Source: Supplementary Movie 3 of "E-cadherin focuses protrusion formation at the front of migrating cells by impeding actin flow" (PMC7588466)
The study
The authors film primordial germ cells (PGCs), which migrate singly using blebs (rounded membrane protrusions), inside living zebrafish embryos, and test what the cell-cell adhesion molecule E-cadherin does in this migration.

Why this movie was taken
To map actin movement over the whole cell, not just along one line. PGCs expressed LifeAct-EGFP, which labels actin filaments; embryos were about 7-9 h old, with source images taken every 0.5 s. What is shown is computed, not raw fluorescence: BioFlow software estimates motion between images. Small arrows give the local direction of actin flow and their colour its speed (blue slow, red fast; 0 to 21 µm/min in the last segment). Grey is the cell shape, outlined from the actin signal; the large black arrow should be the migration direction. After a title card and an introduction to the method, segments compare control morpholino with e-cadherin morpholino (knockdown in the whole embryo), then Control RNA (left) with dominant-negative (DN) E-cadherin made in the PGCs (right). Clock in seconds; scale bars 5 µm in the last segment.

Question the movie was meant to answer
How does actin move in different parts of a polarised PGC, and does this differ when E-cadherin is reduced or blocked?

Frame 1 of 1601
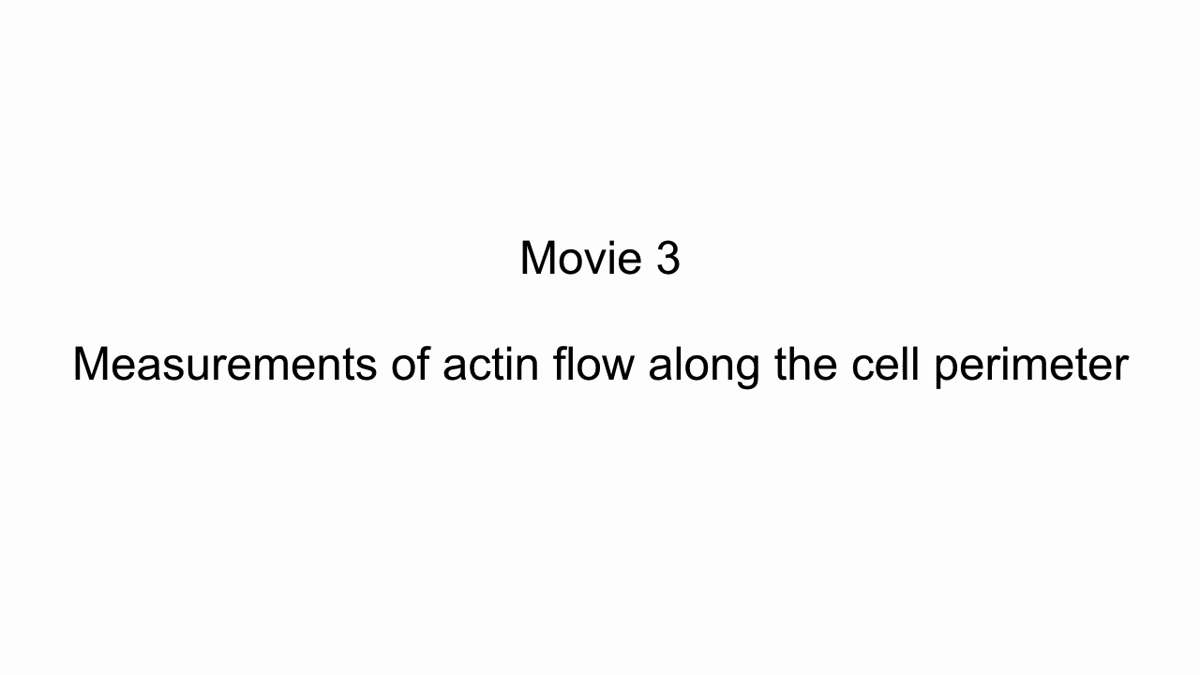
Zebrafish primordial germ cells travel singly through the gastrulating embryo, squeezing between somatic cells toward sources of the chemokine Cxcl12a. From other work, a polarised germ cell advances by blebbing: myosin contraction raises internal pressure, the membrane lifts off the actin cortex at the front, cytoplasm pours in, and a new cortex then assembles beneath the bare membrane. Actin at the front also tends to flow rearward, pulled by myosin. Whether that flow moves the cell depends on grip. If the cortex is linked through catenins to E-cadherin, and E-cadherin binds its counterpart on neighbouring cells, the flow can pull against the surroundings; with a weaker link, actin would probably slip backward faster with less forward movement, as with a disengaged clutch. E-cadherin could instead alter contractility or where actin is organised, so flow has to be compared around the whole cell.

The experiment does this in two ways: the morpholino lowers E-cadherin in germ cells and neighbours alike, whereas the dominant-negative form acts in the germ cells themselves.

No cell is visible yet. The opening card names only "actin flow along the cell perimeter", so polarity, blebbing and flow cannot be judged at this point.

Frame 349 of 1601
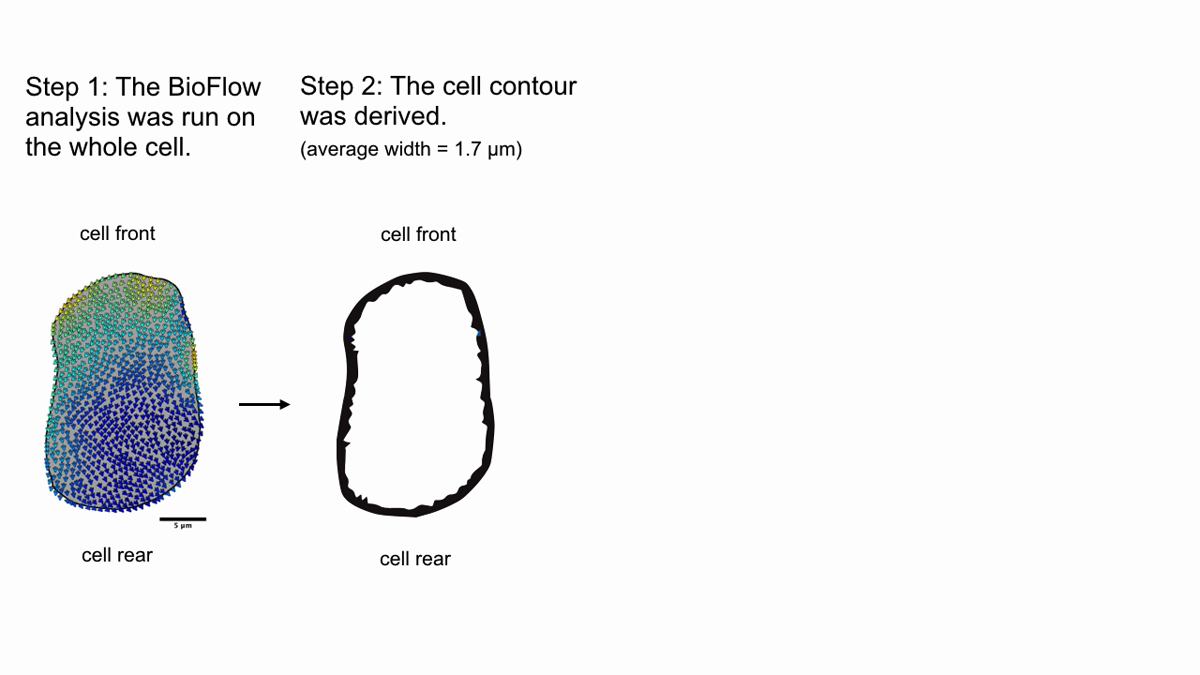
This germ cell is mechanically polarised: its actin moves fastest in the front third, especially under the leading edge, and is slowest through the middle and rear. A moderately fast band continues back along one flank. The arrows appear to run mostly rearward, lying inside the leading edge and projecting past the trailing edge, so the front cortex is probably being drawn toward the rear. A likely cause is actin turnover and myosin pulling concentrated at the front, where blebs form and new cortex assembles, while the rear cortex of this cell is more stable. Speed is not purely a front-to-back gradient, since one flank has a small fast patch just behind a slow stretch of edge; local contraction, a shape change or a tracking error could each explain it.

The analysis then keeps only a rim averaging 1.7 µm wide. That makes biological sense, because the cortex lies beneath the membrane, where E-cadherin could couple it to neighbours, whereas motion computed deep inside may partly reflect cytoplasm or interpolation. This is a single still example with no treatment or numerical speed scale given, so it suggests retrograde flow but cannot give its rate or show an E-cadherin effect.

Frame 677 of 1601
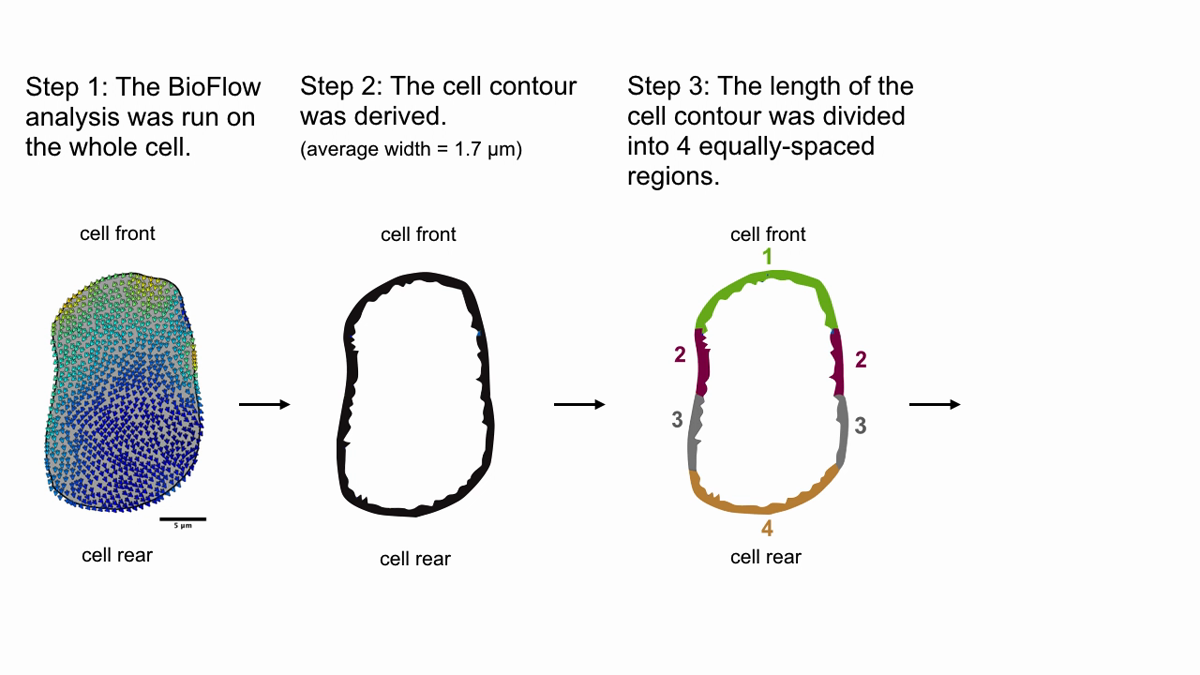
The germ cell itself has not changed: this is the same still example, now with its cortex divided into four zones, from the leading cap (1) through front flanks (2) and rear flanks (3) to the trailing cap (4). These zones probably do different mechanical work. The front cap is where blebs would form and cortex be rebuilt; the flanks lie along neighbouring cells, where E-cadherin could resist rearward-moving actin; and the rear cap is where cortex would gather and be dismantled or retracted.

Comparing zones can help separate explanations. A lost grip should speed rearward flow mainly where cortex was coupled, whereas a general rise in contractility might change all four. The zones also blend local differences: in this cell, the slow stretch of edge falls within the front cap and the fast patch within one front flank, while left and right flanks share a number. No treatment effect is shown yet.

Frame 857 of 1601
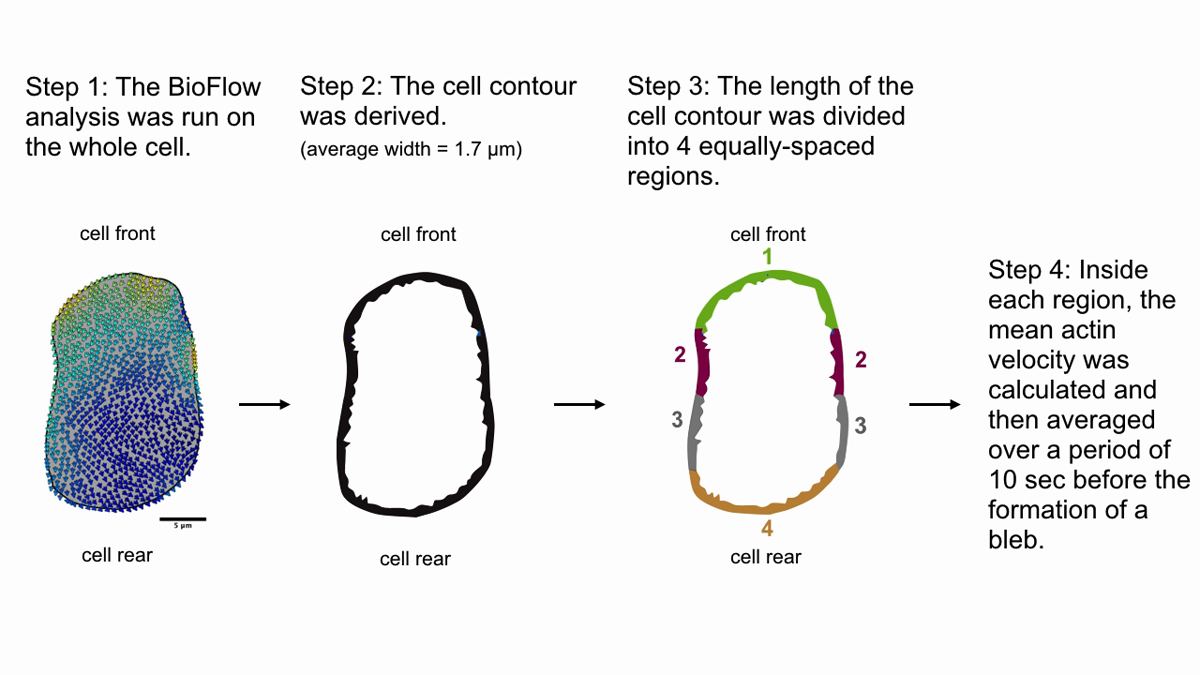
The germ cell itself is still the same static example; what is new is which moment of its bleb cycle is measured, the 10 s before a bleb forms, with actin velocity averaged within each zone. This is probably when myosin is tensing the cortex and raising pressure while the membrane is still attached. Once a bleb inflates, the front edge jumps outward and leaves its old cortex behind, so apparent motion would mix cortical flow with expansion and new actin assembly.

At 0.5 s per image, 10 s gives about 20 steps. Actin moving at 10 µm/min would travel roughly 1.7 µm in that time, enough to strain or thin the front cortex and perhaps help the membrane detach.

Averaging favours sustained flow but would dilute a one- or two-second contraction. If the mean is of speed rather than direction, it also cannot by itself separate rearward slip from other motion. No bleb or E-cadherin comparison has been shown yet.

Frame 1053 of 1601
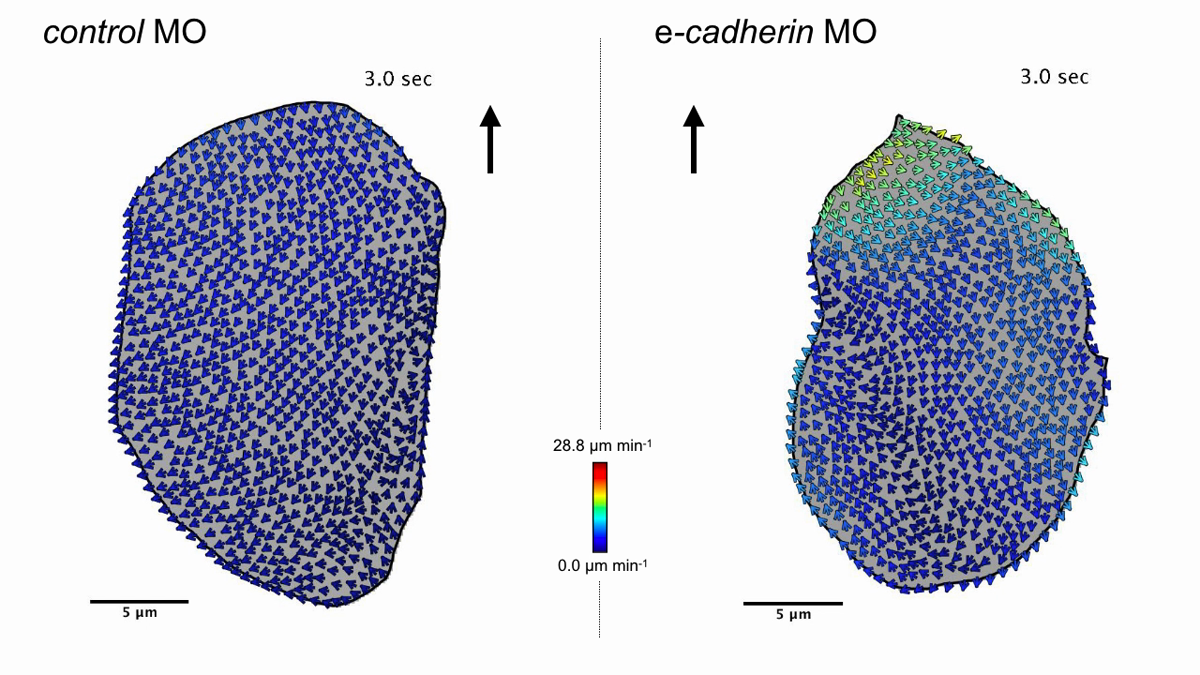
With E-cadherin knocked down, the germ cell's front cortex moves actin in fast, shifting bursts, while actin in the control cell stays near the bottom of the shared speed scale, with only faint rearward quickening in its front. In the knockdown cell, the fastest flow begins on one front flank and switches to the opposite shoulder, where it nears the top of the scale (28.8 µm/min) at 1.5 s and stays fast at 2.5 s, when the first flank also quickens again. By 3 s the flow turns: actin beside the tip streams sideways across the front, even slightly outward at the edge it approaches, and only then back along that flank. The rear stays much slower.

Local myosin contraction probably drives these bursts, and weaker attachment to neighbours would let the cortex slip further with each pull. The front bias fits lost grip better than a uniform rise in contractility, but stronger front contractility remains possible. Neither cell advances over 3 s, and both knockdown shoulders have already sunk by about half a micrometre, so some rearward motion is the cell edge itself drawing in rather than actin sliding beneath it. This is one cell per condition, and the knockdown also affects neighbours.

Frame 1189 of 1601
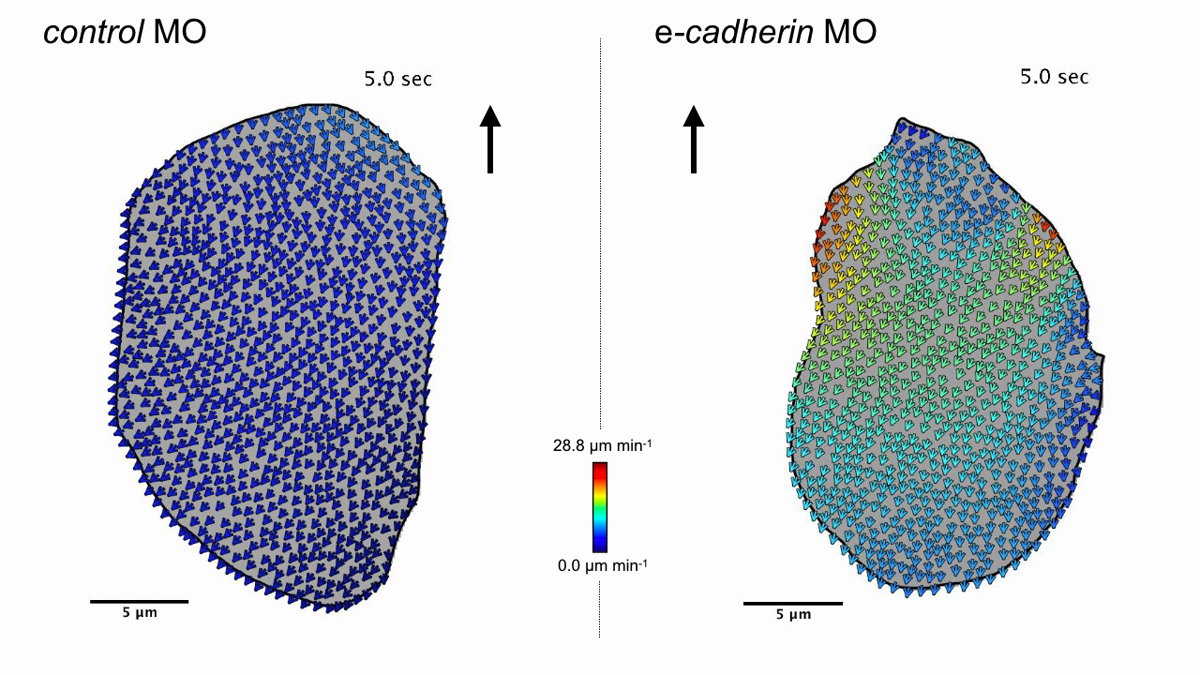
The knockdown germ cell's actin changes from a sideways burst at the tip into sustained rearward flow through much of the cell. From 3.5 s the tip slows while both front flanks speed up, alternating in strength. By 5 s both flanks carry flow near the top of the scale, the middle runs at roughly half of it, and even the rear has quickened. Myosin is probably drawing poorly anchored front cortex backward along the flanks; both shoulders keep sinking below the tip, as contraction there would produce.

Meanwhile the edge just beside the tip, toward which actin streamed at 3 s, swells outward by roughly half a micrometre. Contraction of the shoulders could be pressing cytoplasm into it, so this may be the first stage of a bleb, although the outline cannot show whether membrane has left its cortex.

The control cell also pulls its actin rearward, in a pulse from its leading edge at 4 s, but this stays in the lower third of the scale and has largely faded by 5 s. Its front, too, has slipped back slightly, by about 0.3 µm. Knockdown therefore seems to strengthen and prolong a normal behaviour.

This spread weakens my earlier argument from front bias. Greater contractility, or a slight backward shift of the whole cell too small to see in its outline, could contribute.

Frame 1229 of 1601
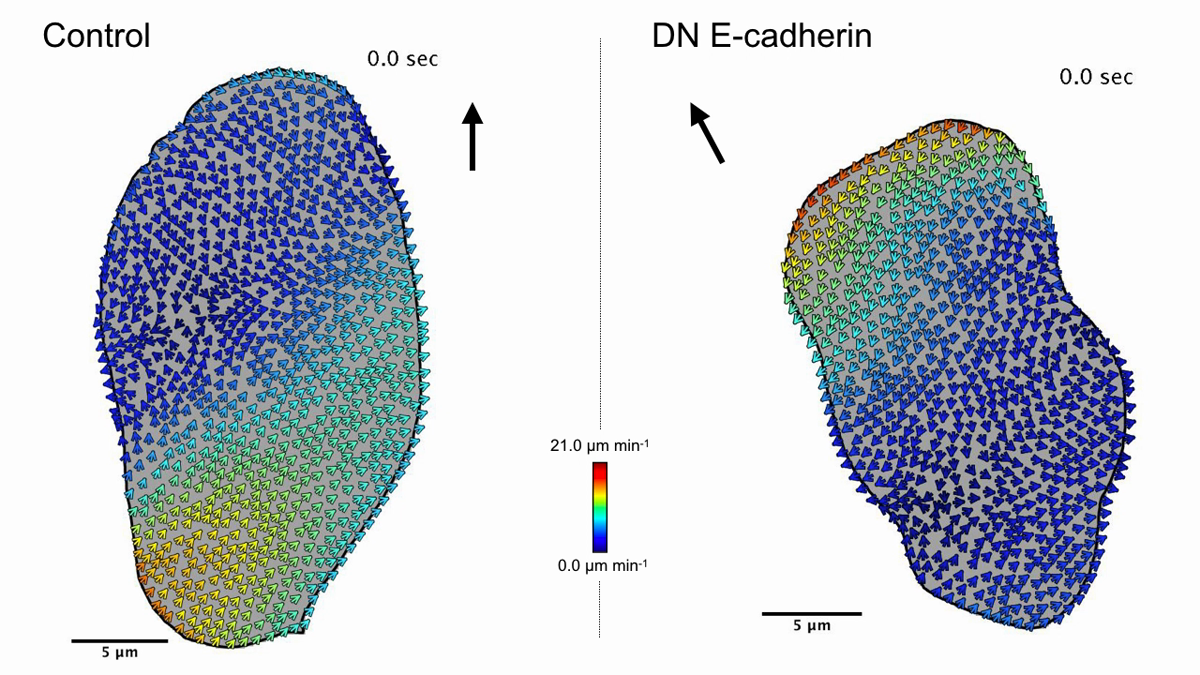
With E-cadherin blocked in the germ cell itself, actin is moving fastest in the front. Along the leading edge and one front shoulder it reaches the upper part of the new, lower scale (21 µm/min), running obliquely sideways and rearward, while the rear barely moves. Because the dominant-negative protein is made in the germ cells, this resembles the knockdown without requiring loss of E-cadherin from neighbours, which favours a weakened cortical grip within the migrating cell. Stronger front contractility still fits.

The control cell is not simply quiet: its front is slow, but its rear actin moves forward and toward one flank, at about half the scale on average and two-thirds or more at the tail corner. Probably the tail is being retracted by myosin while the front stays anchored, although movement of the whole rear would look similar. The rear cortex is thus not always the quieter part of a germ cell, so zones and direction matter more than overall speed. This is only the first time point.

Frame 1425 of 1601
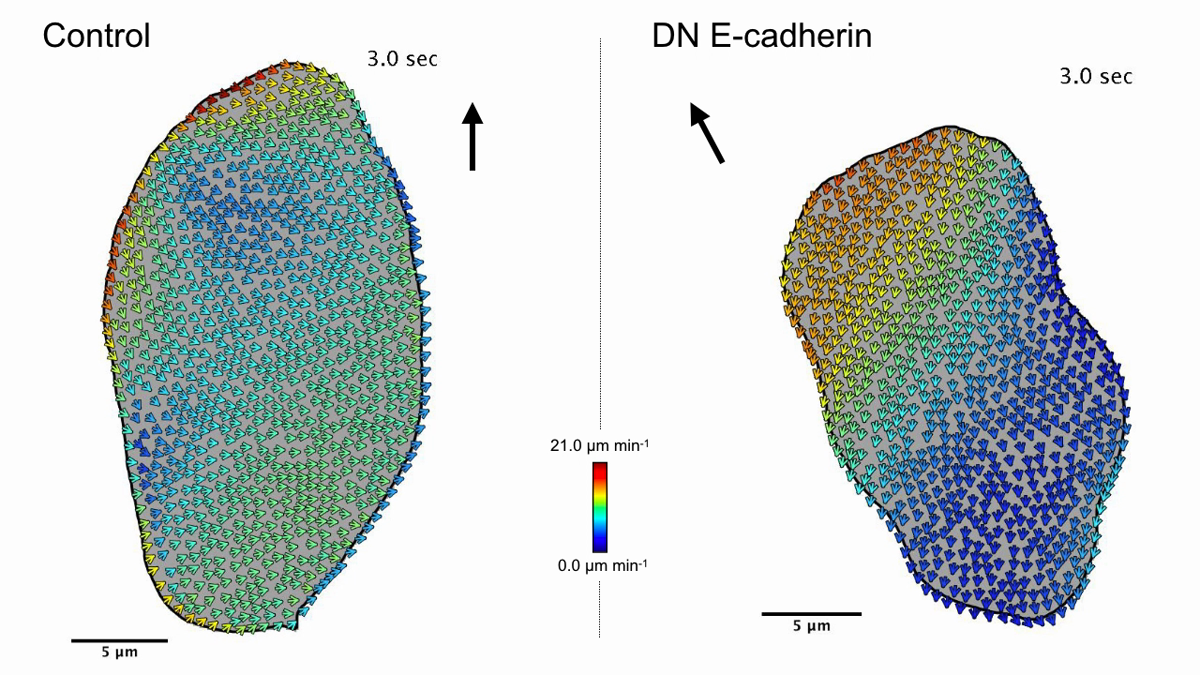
Actin in the dominant-negative germ cell keeps flowing rearward from its front in recurring pulses. Flow peaks at one front shoulder at 1 s, eases, then by 3 s returns across most of the front half and down that flank: less extreme at its peak but more widespread, with a similar average speed across the front. The rear stays near the bottom of the scale. Yet the cell gains no ground: the shoulder facing its migration direction holds still, the neighbouring crest of the front sinks by about 0.4 µm, and the tail draws in by about as much. That is what a slipping clutch would produce, with myosin hauling on cortex that transmits little force to neighbours. Plain shortening of the cell would also look like this, because part of the rearward motion is the crest itself moving back.

The control cell instead draws its rear forward and sideways in pulses, and its tail outline has moved in by about 0.8 µm while the tip edges forward by about 0.3 µm. Tail retraction therefore accounts for at least part of its rear actin motion.

At 3 s the control's leading rim and one front flank abruptly approach the top of the scale, with largely sideways motion at similar speed through the whole body. My picture of a steadily anchored control front was thus too simple; a brief local contraction, a shape change or a whole-cell shift could explain this, and the even sideways motion favours a shift.

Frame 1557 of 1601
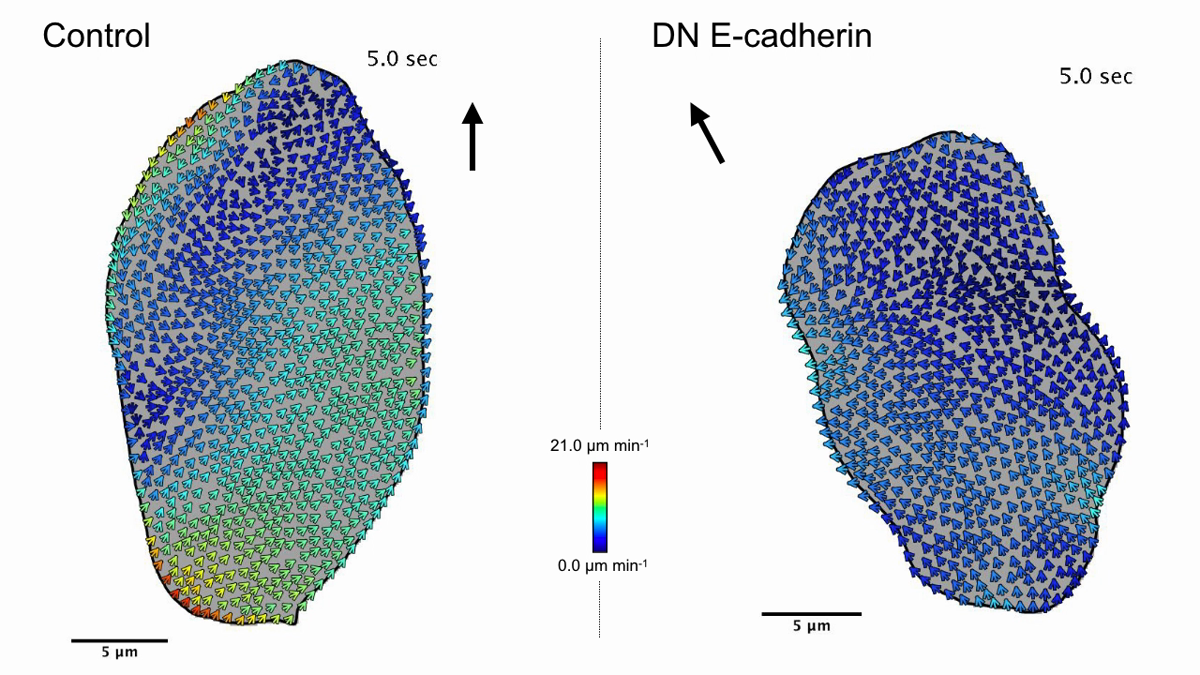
The dominant-negative germ cell's rearward actin flow proves intermittent. It drops sharply by 3.5 s, flares again at one front shoulder at 4.5 s, near the top of the scale and running back along that flank, then dies away by 5 s. The front probably alternates between myosin-driven contraction and relaxation. Its tail also shows a brief forward pulse at 3.5 s. Over these 2 s the tail draws in by a further 0.3 to 0.4 µm and the crest of the front falls back by about 0.2 µm, continuing the slow shortening already under way rather than jumping with the pulses. Shortening without advance still fits poor grip, but contraction alone could do the same.

The control cell's front burst has faded sharply within 0.5 s, leaving moderate flow along one flank, whereas its rear actin keeps moving forward and sideways, peaking around 4 s and still fast at the tail corner at 5 s. Its tail edge keeps pace, which suggests sustained tail retraction, although another rearward front-flank patch appears at 5 s. Neither cell blebs clearly, so the difference lies in where flow recurs, front versus rear, in one cell each.

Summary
Primordial germ cells carry a contractile actin cortex beneath the membrane. From other work, myosin pulls on it, and its grip on neighbours probably decides whether the pull moves the cell forward or merely drags actin backward. After the method section, the morpholino control shows slow actin, with weak rearward pulses in its front, the clearest at 4 s. In the E-cadherin knockdown cell, bursts shift between the front shoulders and turn sideways across the tip at 3 s; then rearward flow spreads down both flanks and nears the top of the scale by 5 s. Its shoulders sink while the edge beside the tip swells outward, perhaps an early bleb.

The dominant-negative cell flows rearward from its front in pulses, strongest near 1, 3 and 4.5 s and gone by 5 s. Meanwhile its tail steadily draws in by about 0.8 µm and the crest of its front falls back by about 0.6 µm, so it shortens without advancing. The RNA control moves its rear actin forward and sideways almost throughout, drawing its tail in by about 1.2 µm while its tip advances about 0.4 µm. It also has a brief front burst at 3 s.

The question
Partly. Both perturbed cells show stronger and longer rearward actin flow at the front and front flanks than their controls (frames 1053 and 1189 for knockdown; 1229 and 1425 for dominant-negative). Agreement between the two supports a role for E-cadherin within the germ cell in restraining front cortex, as a clutch would; a later review draws the same conclusion [PMC8260996]. The difference is regional: the RNA control's rear is faster than the dominant-negative rear (1229, 1557), so reduced function does not simply speed all actin.

Slip is not shown directly. The perturbed cells' front edges themselves draw in at several µm/min, so part of the measured flow is cortex moving with the membrane. Failure to advance is not specific either, since the morpholino control's front also recedes by about 0.3 µm. Greater contractility remains possible, although the study's supplement reports no significant change in RhoA activity with either treatment. One cell per condition, about 5 s each, and no zone averages leave variability unknown.

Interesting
The RNA control's tail advances at about 14 µm/min, at least as fast as its average rear actin (6 to 13 µm/min). Its rear may therefore move as a retracting body rather than flow beneath the membrane. Moderately sure; tracking membrane and actin together would test this.

The dominant-negative front pulses recur within 1.5 to 2 s, far faster than the roughly 30 s contractile pulses of the worm zygote [PMC5354522]. They could be brief contractions between failed attempts to bleb, but tracking noise or embryo jitter could mimic them, and the outline shortens smoothly rather than in steps. Low confidence; longer films with myosin and calcium reporters, using neighbouring nuclei as a motion reference, would help.

Front flow is lopsided: the knockdown shoulders alternate and the dominant-negative cell favours one flank. Uneven contact with neighbours or shifting contraction sites could cause this, and pooling the two flanks would hide it. The knockdown cell adds a clue, because its small bulge appears where actin had just streamed sideways. In another movie of the study, what looks like the same cell, with the same filaments at its tip and flank, forms a protrusion beside its tip. The asymmetry is visible, but its cause is a guess. Labelling neighbour membranes and α-catenin, and scoring flanks separately, would show whether flow is fastest where contact is weakest.

